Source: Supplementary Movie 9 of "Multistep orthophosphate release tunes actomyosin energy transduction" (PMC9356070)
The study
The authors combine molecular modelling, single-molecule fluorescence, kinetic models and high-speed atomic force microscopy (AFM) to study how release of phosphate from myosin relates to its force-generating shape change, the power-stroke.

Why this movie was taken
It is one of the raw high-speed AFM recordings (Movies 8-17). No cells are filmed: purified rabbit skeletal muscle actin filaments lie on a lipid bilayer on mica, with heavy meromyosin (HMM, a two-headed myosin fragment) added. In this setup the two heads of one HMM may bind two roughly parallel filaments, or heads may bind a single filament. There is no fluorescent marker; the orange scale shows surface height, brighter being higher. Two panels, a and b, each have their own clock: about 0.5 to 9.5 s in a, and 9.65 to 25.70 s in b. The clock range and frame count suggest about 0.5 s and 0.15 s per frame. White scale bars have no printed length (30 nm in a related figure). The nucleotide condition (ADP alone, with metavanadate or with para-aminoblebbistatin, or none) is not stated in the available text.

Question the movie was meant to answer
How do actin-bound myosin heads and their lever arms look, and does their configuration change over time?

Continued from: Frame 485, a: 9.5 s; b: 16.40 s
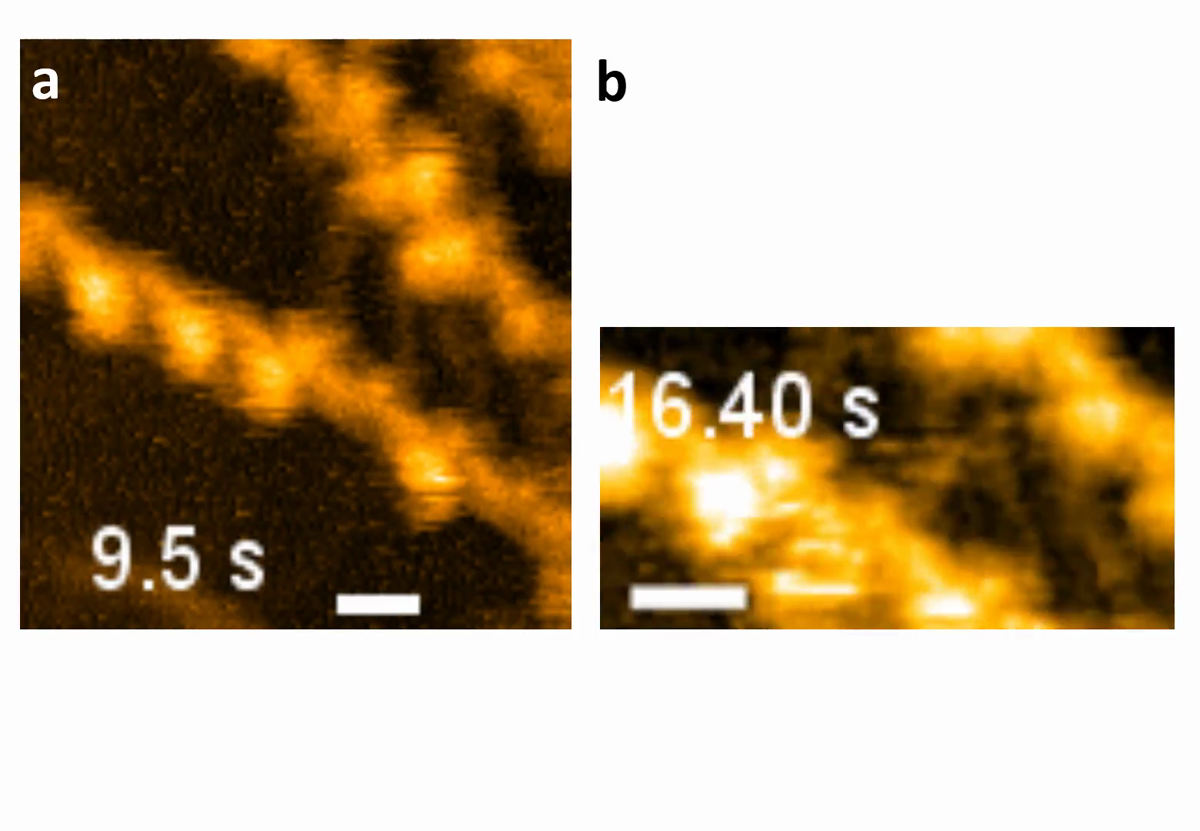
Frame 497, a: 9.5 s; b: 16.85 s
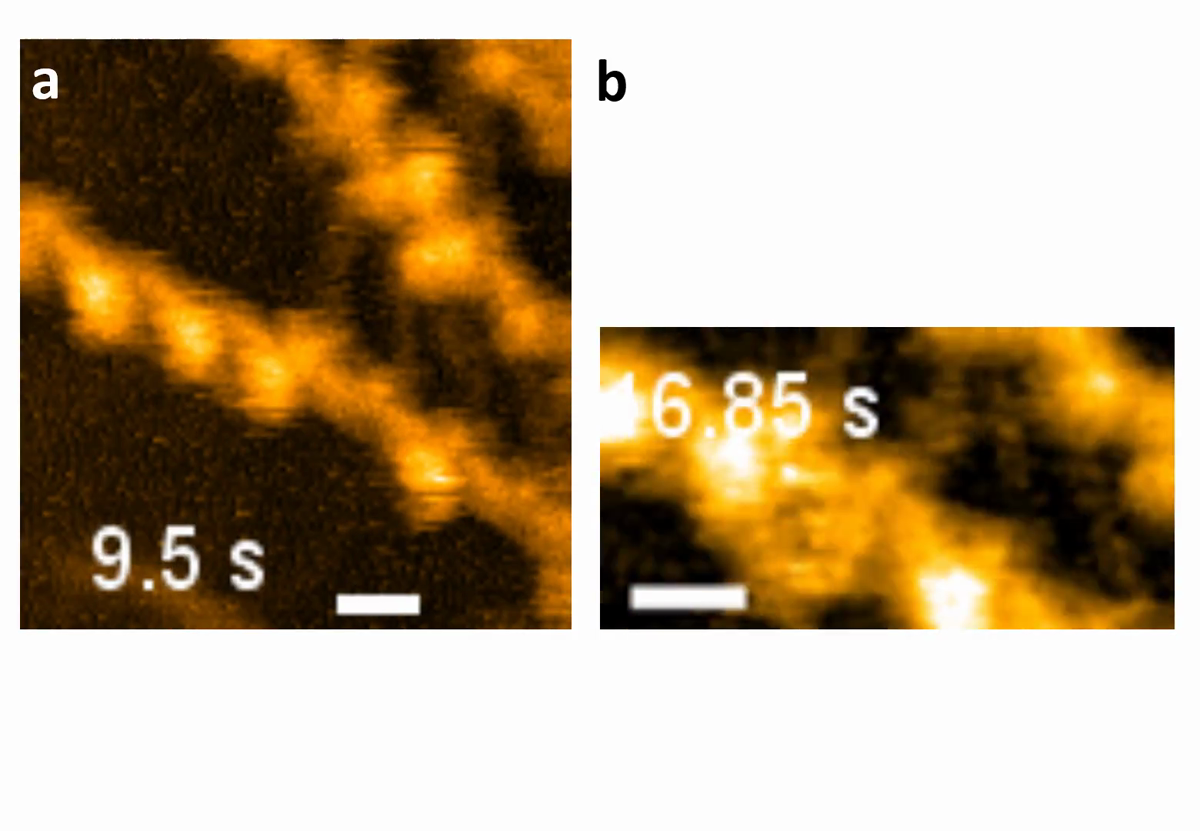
The mobile protein at the fourth site still fails to dock, but it stays on the head-bearing side of the lower filament rather than leaving. Its tall streaks give way to low material with one thin streak at 16.55 s, then a small tall patch about one actin repeat from the third HMM at 16.70 s. By 16.85 s only a broad, low bulge remains, reaching back toward that HMM. A loosely held head probably touches actin for less than a scan, then lies low beside the filament; tip pushing could give the same sequence. The low bridge fits a tether to the third HMM, but no continuous lever arm or tail is resolved.

The third HMM stays bound, with a small separate spot beside it; its lower peak at 16.85 s is too brief to call a lever swing. Drift has brought more of the fifth-site HMM into view. It is compact and nearly streak-free, about two repeats from the third, which supports its identity and shows how a stably bound head looks under the same tip.

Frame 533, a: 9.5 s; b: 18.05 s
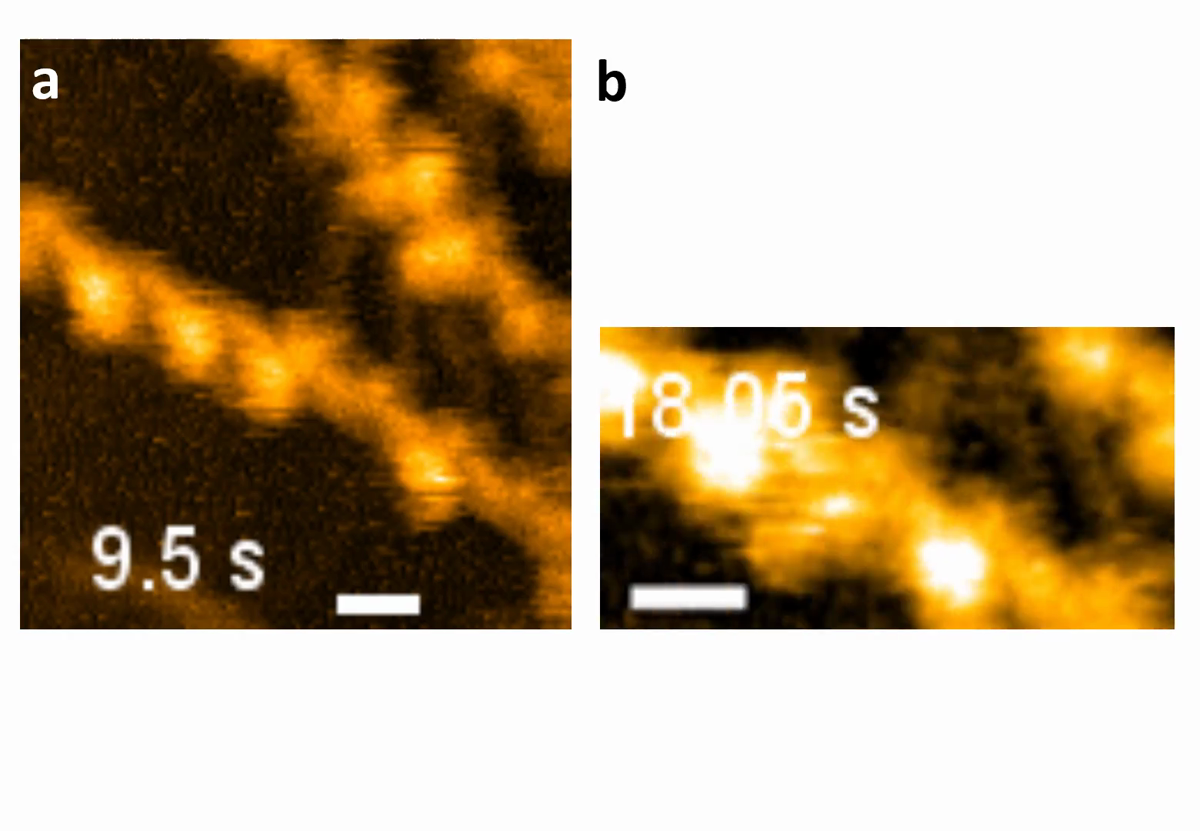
The protein at the fourth site on the lower filament still cycles between brief, taller contact and a low, mobile state, without lasting docking. A small peak lies off the filament axis at 17.00 s, sinks to a broad bulge by 17.15 s, then becomes a tall body closer to actin at 17.60 s, about midway between the third and fifth HMMs. It shrinks by 17.75 s and is a thin streak above a low lobe at 18.05 s.

Known weak binding by a head with ATP or ADP and phosphate could produce such contacts, but so could a tip-disturbed head in another state. Retention for over a second argues against repeated chance arrivals. My preferred tether, the third HMM, is not proven: the peak is about one repeat from both neighbours, although a lower notch usually separates it from the fifth.

Both neighbours stay bound. The third's brighter top at 18.05 s is no resolved lever swing.

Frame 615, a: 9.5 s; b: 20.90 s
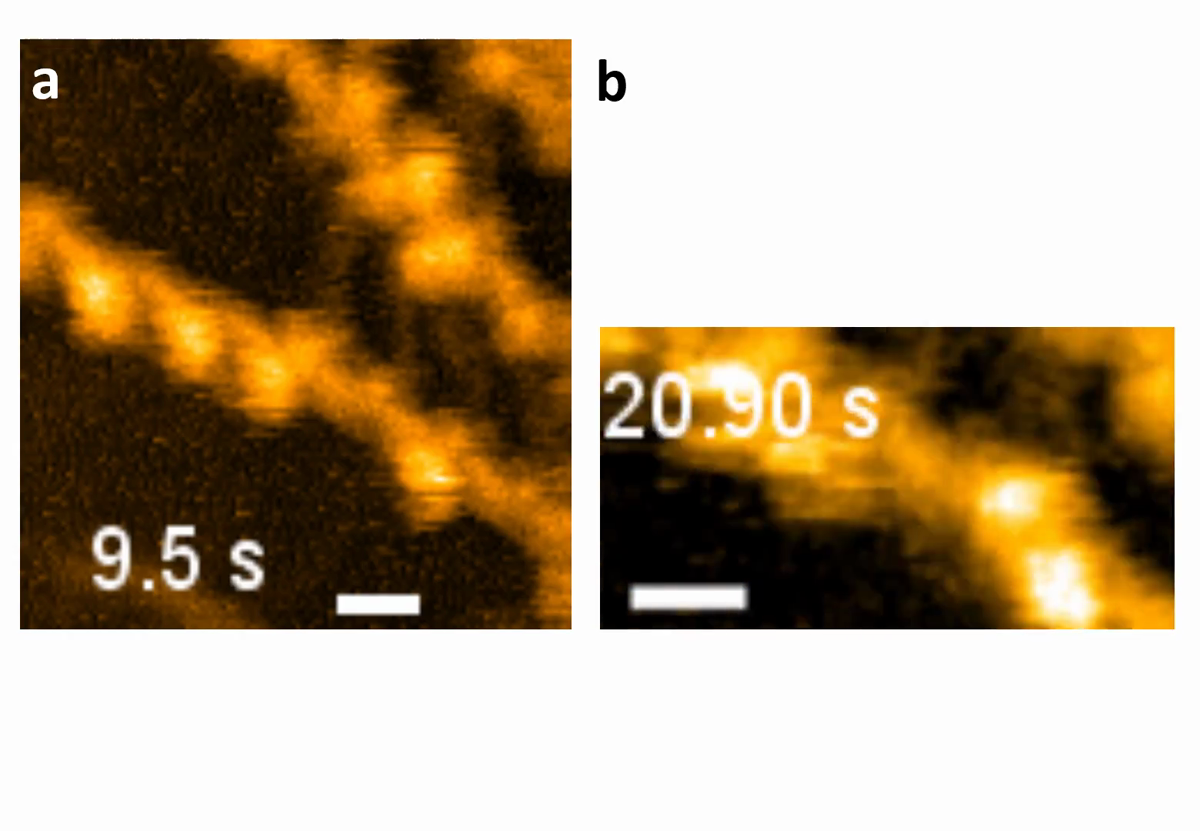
The HMM at the fifth site on the lower actin filament, firmly held through 20.15 s, lets go or moves by 20.30 s, when only short streaks remain around it, and leaves smooth actin at 20.45 s. In the same interval a tall body appears about 30 nm farther along, one actin repeat, on a stretch that was low at 20.15 s. The filaments barely move between these scans, so drift did not bring it in. Loss at one site and gain at the next within 0.3 s could be one HMM rebinding or carried over by the tip, or a second HMM arriving; no lever or tail is seen crossing between them.

By 20.90 s a smaller body sits on actin about 25 nm back from the tall one, roughly 15 nm from where the fifth-site HMM stood, so it is not clearly the same site reoccupied. In rigor, the two heads of a cardiac HMM bind adjacent actin subunits (PMC13510625), much closer than this, so two molecules are more likely, though one stretched HMM is not excluded.

At the fourth site, streaky contact continues to 20.30 s, with a tall body against the third HMM at 20.00 s, then mostly low material, still without lasting docking. The third HMM looks lower at 20.90 s, but general dimming prevents reading this as a lever swing.

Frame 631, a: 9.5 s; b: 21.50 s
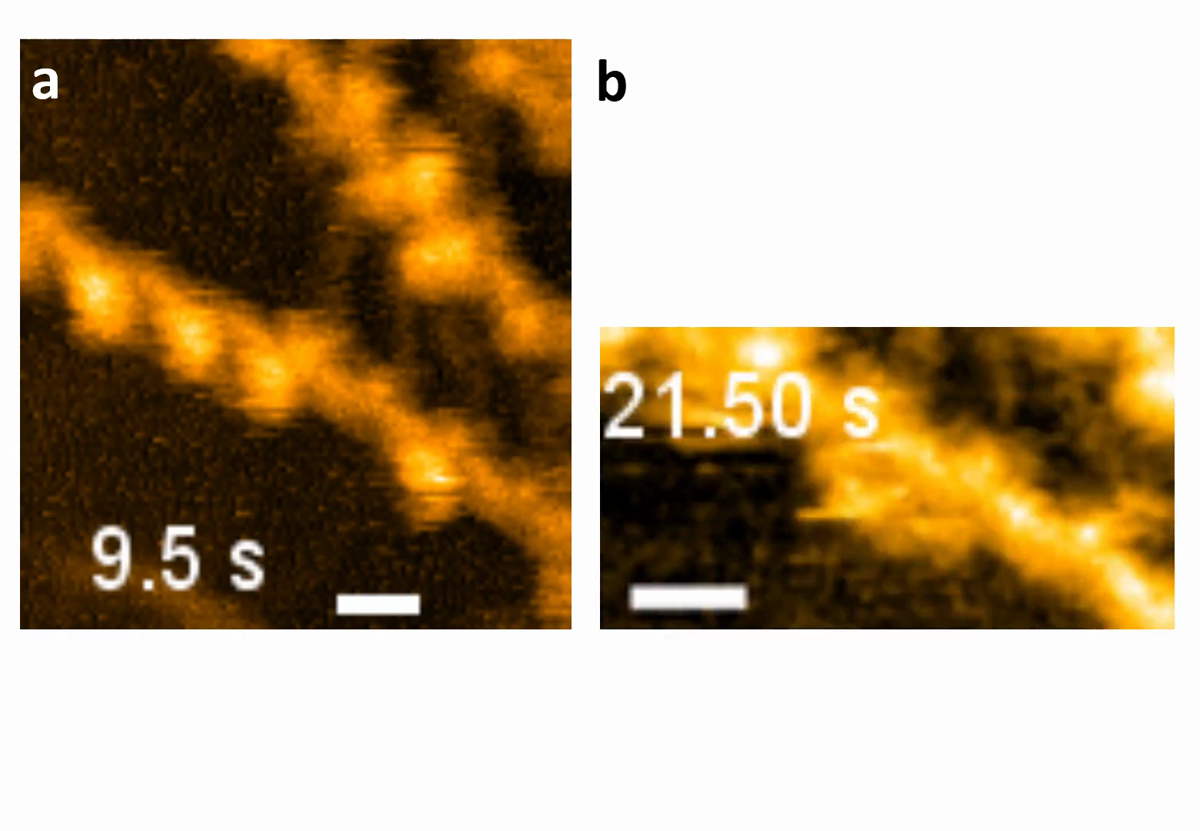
The two tall HMM bodies farther along the lower filament both let go of actin, or are knocked off, between 20.90 and 21.05 s. They vanish within one scan interval and leave a smooth filament, with no tall body back at either site by 21.50 s. Losing both together would suit the two heads of one HMM, but their spacing of about 25 nm is wide for that, and a single tip disturbance could remove two molecules. With ATP status unknown, the loss cannot be called nucleotide-driven release.

The low, mobile protein nearer the third HMM remains. It spreads into a broad bulge at 21.35 s and is ragged and streaky by 21.50 s, so it stays near actin without clear docking. It could be a loosely tethered head, or part of the released HMM recaptured nearby. The sharp line across actin at 21.20 s is only one brief tip event. The remaining protein and actin brighten because the display rescales once the tall bodies are gone, so no lever swing can be inferred.

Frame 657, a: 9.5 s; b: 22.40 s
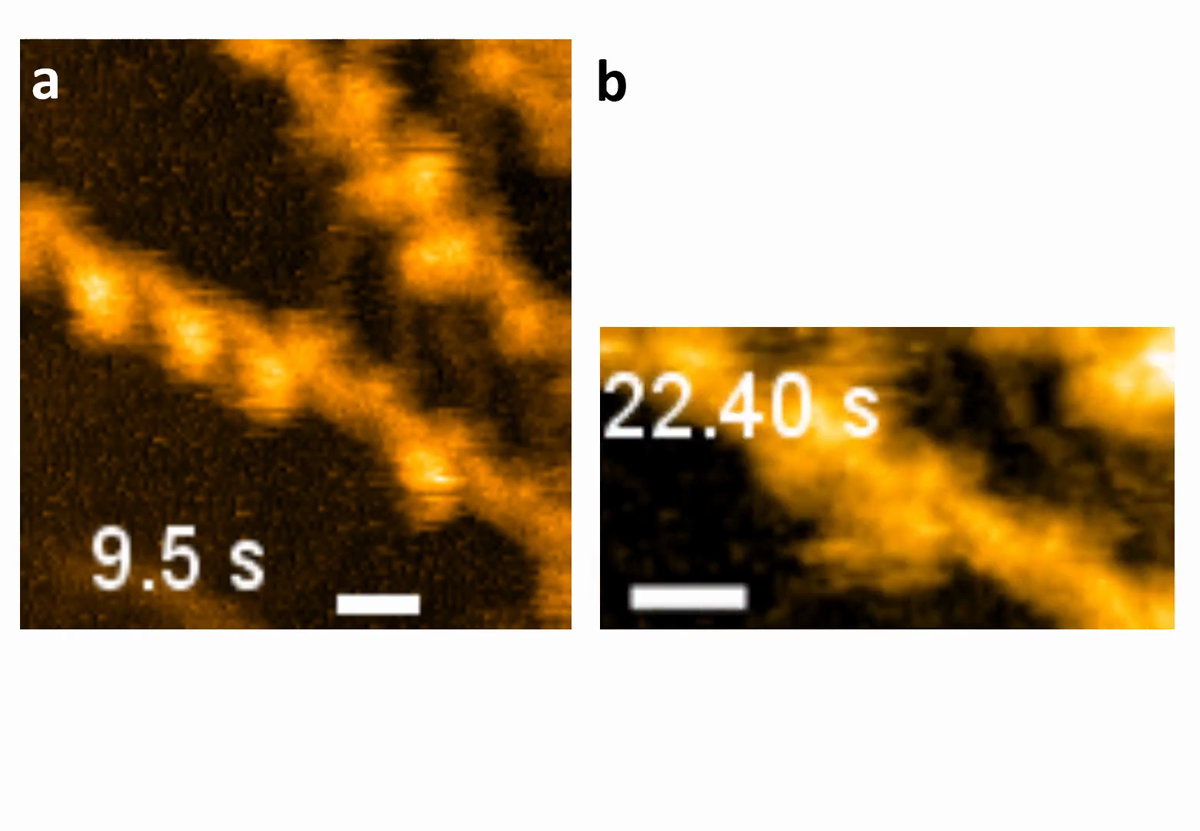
The mobile HMM protein beside the lower filament now holds still briefly, probably because a head docks on actin and then lets go. It is a low, ragged bulge at 21.80 s, then a tall, compact, streak-free body on the head-bearing side by 21.95 s. It keeps its place at 22.10 and 22.25 s and collapses into low, streaky material by 22.40 s. Nearby actin changes little in height across the rise and fall, so this is not display rescaling.

The hold spans three scans, a lifetime of roughly 0.3 to 0.6 s, so docking does not always fail, as my earlier notes implied. Known weak binding turns over in milliseconds, so this could be a stronger attachment or rapid rebinding averaged by the scan. The protein remaining before and after fits a head on a retained molecule better than a new arrival. Tip force could have ended the hold. The final drop looks like loosening, not a lever swing.

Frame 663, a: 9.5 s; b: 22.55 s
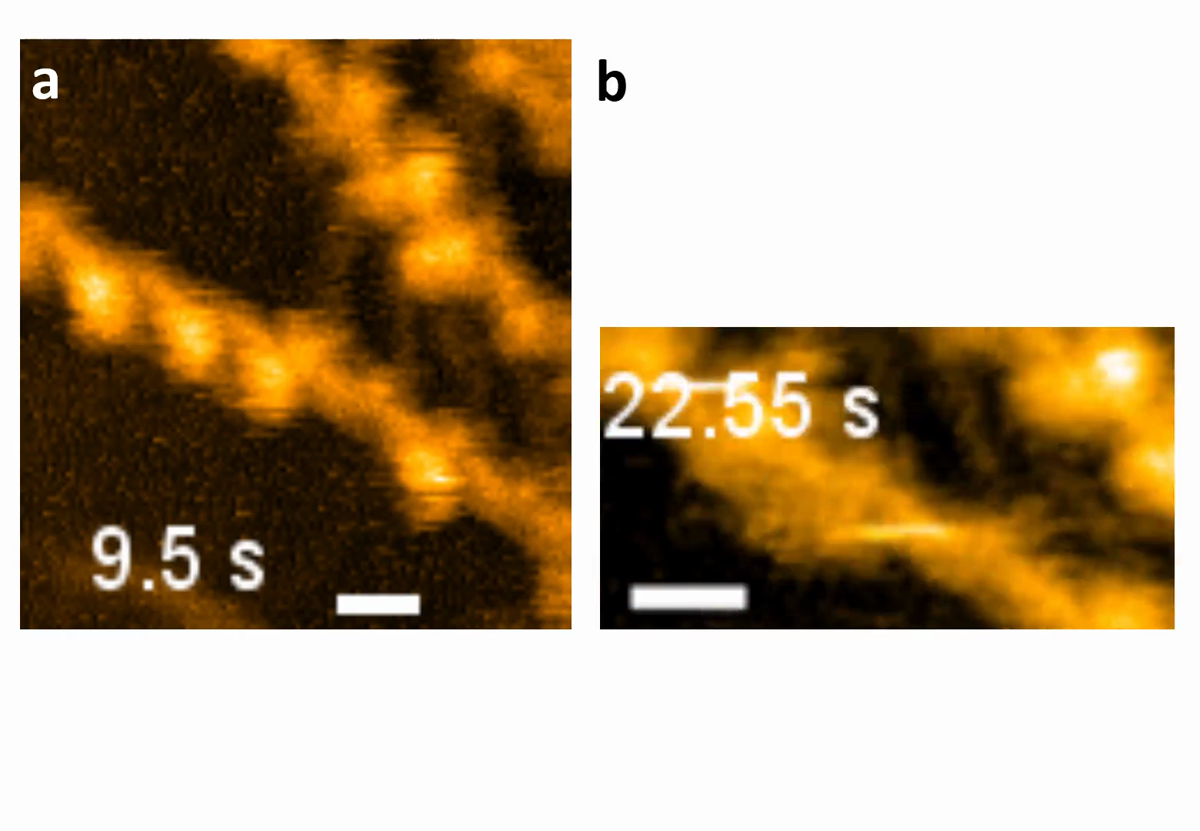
The HMM protein beside the lower filament stays loose after its brief hold and does not redock in this scan. It is again a broad, low bulge on the head-bearing side, crossed at its junction with actin by one thin, tall streak. The streak fills only about a twentieth of the scan's height, so at a steady scan rate the tip met something tall there for probably less than 10 ms. That matches the known millisecond lifetime of weak actin binding, but a head flicked by the tip would look the same. A similar thin line further back along the same filament, partly under the clock, makes a tip-related cause more plausible.

Since the bulge survives, the molecule has apparently kept some attachment, whether to actin, the membrane or a neighbouring HMM. On the upper filament, a second tall body comes into view as both filaments shift the same way, so this is drift and not new binding. No lever swing is resolved.

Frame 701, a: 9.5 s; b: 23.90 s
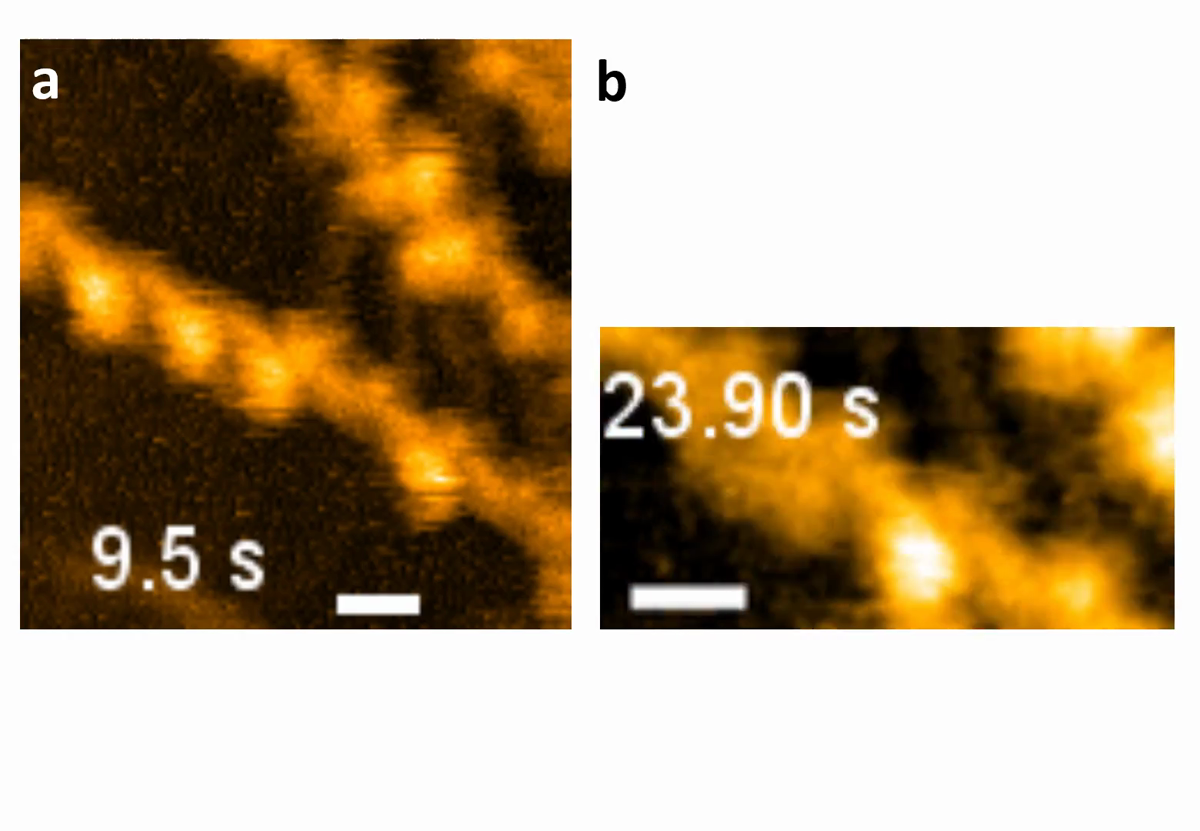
An HMM head, or a close pair, docks on a bare stretch of the lower filament about one actin repeat beyond the low bulge. The spot is empty at 22.70 s. At 22.85 s a short, tall streak and a broad swelling lie on actin close by, gone in the next scan and probably protein passing or touching down briefly. At 23.00 s a tall patch appears at the spot with an abrupt, flat upper edge under streaks, as if protein arrived while the tip was scanning the site. It is a compact body on the head-bearing side from 23.15 to 23.45 s. At 23.60 s only its top is seen before streaks running well beyond actin interrupt it, so a tip disturbance or brief release is likely. By 23.75 s it is back in place and stays there at 23.90 s.

That is roughly 0.9 s of occupancy, longer than the hold near 22 s, although unbroken binding is unproven. The bulge persists, so it did not simply move over; a partner head or a separate HMM could have docked. The smaller body farther along was already at the edge, and drift brings it into view. No lever swing is resolved.

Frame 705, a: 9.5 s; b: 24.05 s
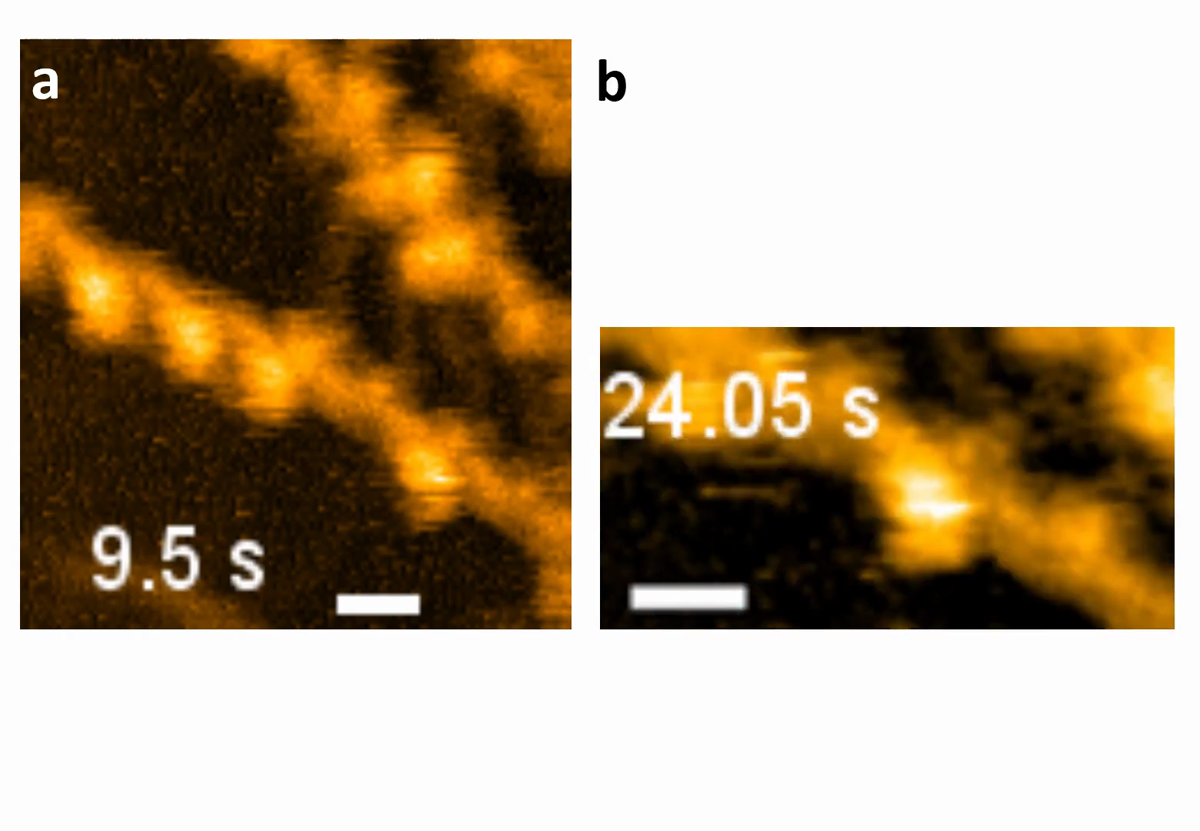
The newly docked HMM head, or close pair, keeps its place on the lower filament but probably shifts or loosens while the tip is crossing it. At 23.90 s it was one tall, compact body. At 24.05 s its actin-side half is still tall, then a sharp sideways streak marks an abrupt drop to a lower lobe pointing away from the filament. A step confined to a few scan lines suggests a sudden movement mid-scan rather than a settled new shape, and the tip could have caused it. The lower lobe might be a lever region or partner head, but one interrupted scan cannot show a swing.

The site has now been occupied for about 1 s, with continuous binding still unproven. Thin streaks over bare membrane near the low bulge suggest loose protein there is still moving. The smaller body farther along loses its distinct peak, though the background also darkens, so this need not be detachment. Bodies on both filaments shift the same way, as drift would produce.

